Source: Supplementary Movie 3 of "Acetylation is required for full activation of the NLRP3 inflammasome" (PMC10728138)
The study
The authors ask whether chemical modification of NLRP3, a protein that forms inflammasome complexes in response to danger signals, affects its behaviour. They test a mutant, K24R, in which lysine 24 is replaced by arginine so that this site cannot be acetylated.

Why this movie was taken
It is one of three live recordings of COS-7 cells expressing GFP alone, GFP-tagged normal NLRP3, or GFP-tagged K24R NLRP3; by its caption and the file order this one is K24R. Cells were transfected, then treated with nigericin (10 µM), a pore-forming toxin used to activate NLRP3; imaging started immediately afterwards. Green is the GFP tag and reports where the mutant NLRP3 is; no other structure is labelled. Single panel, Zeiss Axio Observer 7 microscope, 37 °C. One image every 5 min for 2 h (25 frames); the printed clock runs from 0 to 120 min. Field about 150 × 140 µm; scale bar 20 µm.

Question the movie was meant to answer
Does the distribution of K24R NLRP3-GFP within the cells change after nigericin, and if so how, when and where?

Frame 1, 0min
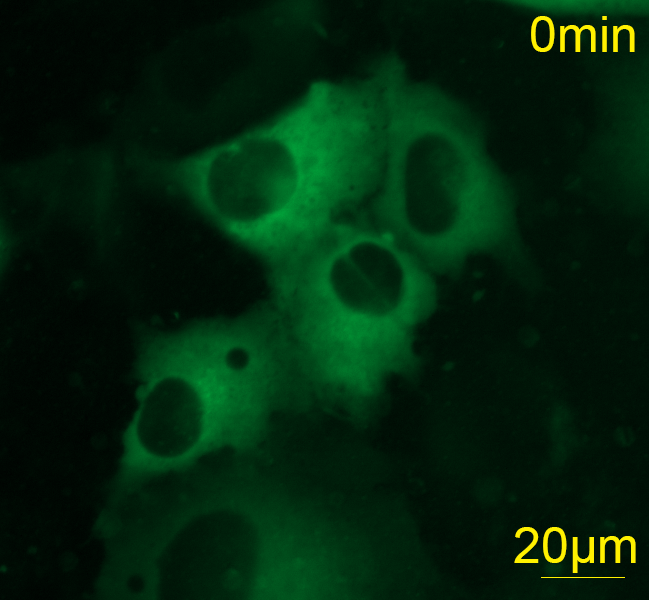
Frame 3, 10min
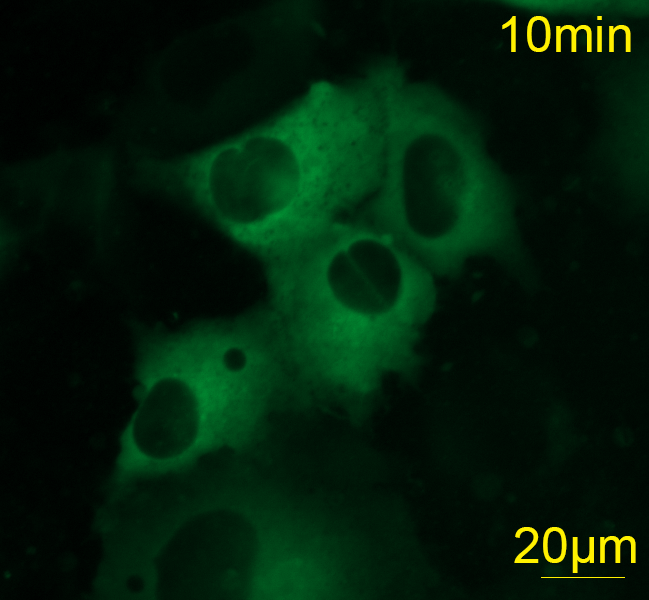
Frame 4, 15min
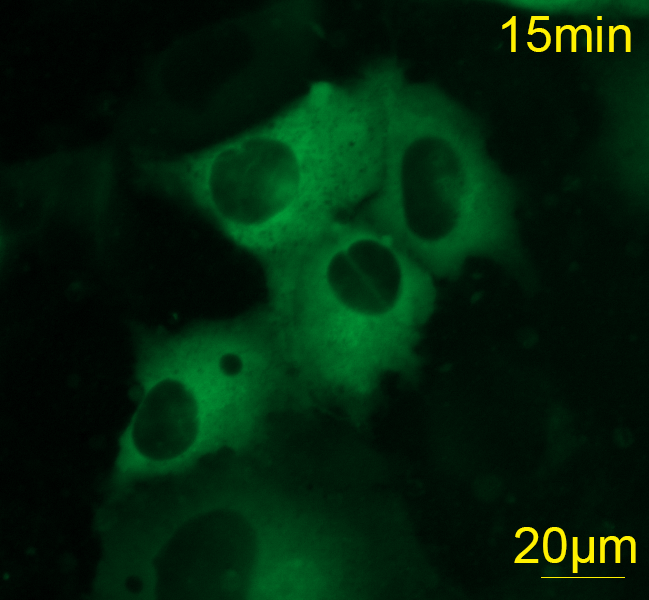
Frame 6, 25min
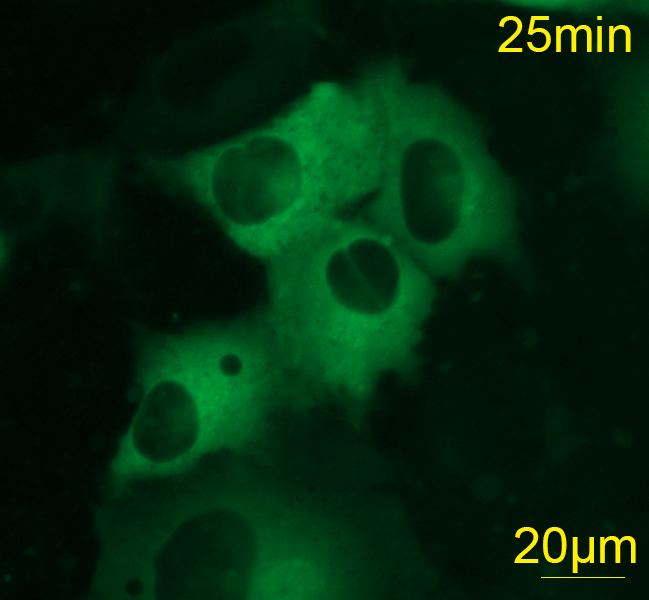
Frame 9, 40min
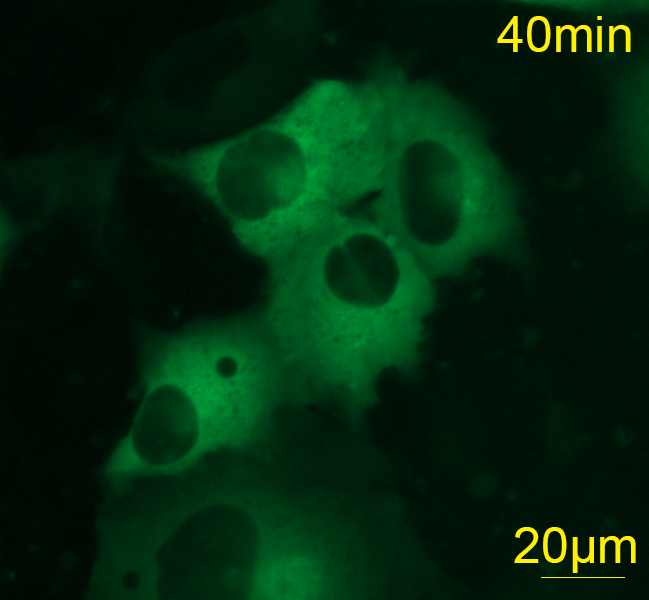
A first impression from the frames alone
The dim bottom cell builds the earliest and clearest K24R cluster, at a site already brighter at time zero. The frames show a smooth juxtanuclear haze in a low-signal cell becoming a bounded patch by 25 min, granular by about 55 min and a many-dotted cluster from 85 min, while nearby cytoplasm dims. This persists through focus changes. If brightness reflects dose, recruitment here does not simply follow expression level. Inference: a limited number of membrane sites may capture a large fraction of a small pool, while in bright cells the free pool hides the same recruitment. It also indicates that loss of lysine 24 acetylation does not abolish relocation. Thicker cytoplasm could explain the early haze, but less readily the later dots.

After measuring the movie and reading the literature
Dim cell gathers mutant NLRP3 first
Of five measured cells making mutant (K24R) NLRP3, one dim cell gathered it beside the nucleus first and most clearly after nigericin, which fits the paper's own statement that the mutant still reaches Golgi-derived membranes; whether low expression is the reason was not tested, and five cells with normal NLRP3 show no such rule.

The movie has no expression measure, membrane marker or untreated K24R cell, so the cause of the difference between cells cannot be tested here.

What is seen: after nigericin, the dim cell at the lower edge gathers K24R NLRP3 beside its nucleus. A haze at time zero becomes a patch by about half an hour and a cluster of dots in the second hour. Contrast against its surround climbs from 1.42 to 2.19 and grain from 1.8 to 5.0%. Using the largest change in four GFP-only cells as the threshold, this cell crosses at 30-35 min in five of five settings. Its neighbour B follows at 50-55, A at 95-105 in four of five settings, and C and D never. By contrast it is thus the earliest of five K24R cells. All five normal-NLRP3 cells cross, at 15-65 min.

What goes against the first reading: by grain, C is earlier (55-60 against 70-80 min), though vacuoles contribute. A and C have equal or stronger bright spots at the end, and B matches or beats E in end fold in two of five settings. The cytoplasm does not clearly empty: the right side falls relative to the patch, the left does not, and the nuclear area brightens. The time-zero haze lies within the GFP-only range (1.1-1.7), and imaging began after the drug; GFP-NLRP3 also sits on the Golgi in untreated HeLaM cells.

Dose: the two dimmest K24R cells respond first and gain most, and masking by diffuse signal explains only part, since gains in absolute excess are also unequal (E 22 to 55, C 34 to 39). But five K24R cells give rho -0.6, p 0.28, and five normal-NLRP3 cells give rho +0.3, with the dimmest rising least. Widefield brightness mixes dose with thickness, and the cell is cut by the frame.

That K24R still relocates is the paper's own claim, plotted with two TGN markers in Supplementary Fig. 3. Fig. 3e prints this very cell with its patch. COS-7 dispersed TGN looking like one cluster is described in PMC9402428. What remains is single-cell timing in one dim cell, from one movie per construct.

Practical point (inference): the constructs are not matched for display range or shown to be matched for expression, so puncta should be compared at matched expression. Best test: bound fraction against expression per cell, with an inert fluorophore, confocal stacks and untreated K24R cells. Overall: real, expected, low novelty.

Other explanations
1. Dose effect (few sites capture a larger share of a small pool). For: the two dimmest K24R cells, E and B, respond first and gain most. Against: rho -0.6 is not significant (p 0.28, n=5); normal NLRP3 has rho +0.3, with the dimmest cell W3 rising least (1.38), W1 most (3.54), brightest W4 1.83; widefield brightness mixes dose with thickness. Needed and not available: expression per cell with an inert fluorophore. About 15% as main cause.
2. Thicker juxtanuclear cytoplasm. For: the time-zero contrast is within the GFP-only range; plausible for much of the early haze (about 50%). Against: GFP-only cells never pass 1.20-fold while E reaches 1.4-1.56 and becomes dotted. About 3% for the later cluster.
3. Focus, scaling, bleaching or shape change. For: flat patch/left-cytoplasm ratio, brightening nuclear area, background jumps. Against: same-frame ratios, dots over many frames, 5 of 5 settings. About 5% for the cluster; probably contributes to size of the rise.
4. Vacuoles carving grain. For: dark holes in A-D; GFP-only V2 grain rises up to 1.5-fold with dark holes. Against in E: bright compact dots. Minor in E, important for A, C and D.

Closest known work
Nearest: PMC10728138 (source, opened): same field and conclusion that K24R reaches dispersed TGN. Left over: timing in single cells, and an untested link to brightness.
PMC9402428 (opened in passages): WT NLRP3 on dispersed TGN through PI4P after nigericin, including COS-7, where dTGN can look like one cluster; not K24R, no dose analysis in passages read.
PMC11392533 (opened in passages): transient GFP-NLRP3 on the Golgi in untreated HeLaM cells, nigericin slows exchange; could explain a time-zero patch; not K24R or COS-7.
PMC8490994 (opened in passages): raised NLRP3 after long LPS goes with larger TGN38-positive puncta, which the authors suggest is due to expression; concerns size, not bound share.
PMC13226650 (opened in passages): expression-matched WT and exon-3-deleted NLRP3; different question.
PMC9810532 (abstract only): endosomal PI4P route.

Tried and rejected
Remote-reference contrast rejected: a GFP-only cell rose from 6 to 25 as it moved off its reference. Local ring used instead. My earlier +10% onset (E and B tie) rejected because GFP-only cells cross it; replaced by a threshold set on those cells in 5 settings, which favours the first reader's 'earliest'. My earlier reading that E differs mainly by low background is narrowed, because gains in excess are unequal. Ring values for B and D remain approximate: the ring dips into nucleus and cell edge. Depletion of E's cytoplasm was not found relative to other cells, though the ring does fall in normal-NLRP3 cell W1, 47 to 24. Cross-movie intensity rejected: range jumps and saturation at 254. Literature searches for dose dependence found none but were narrow.

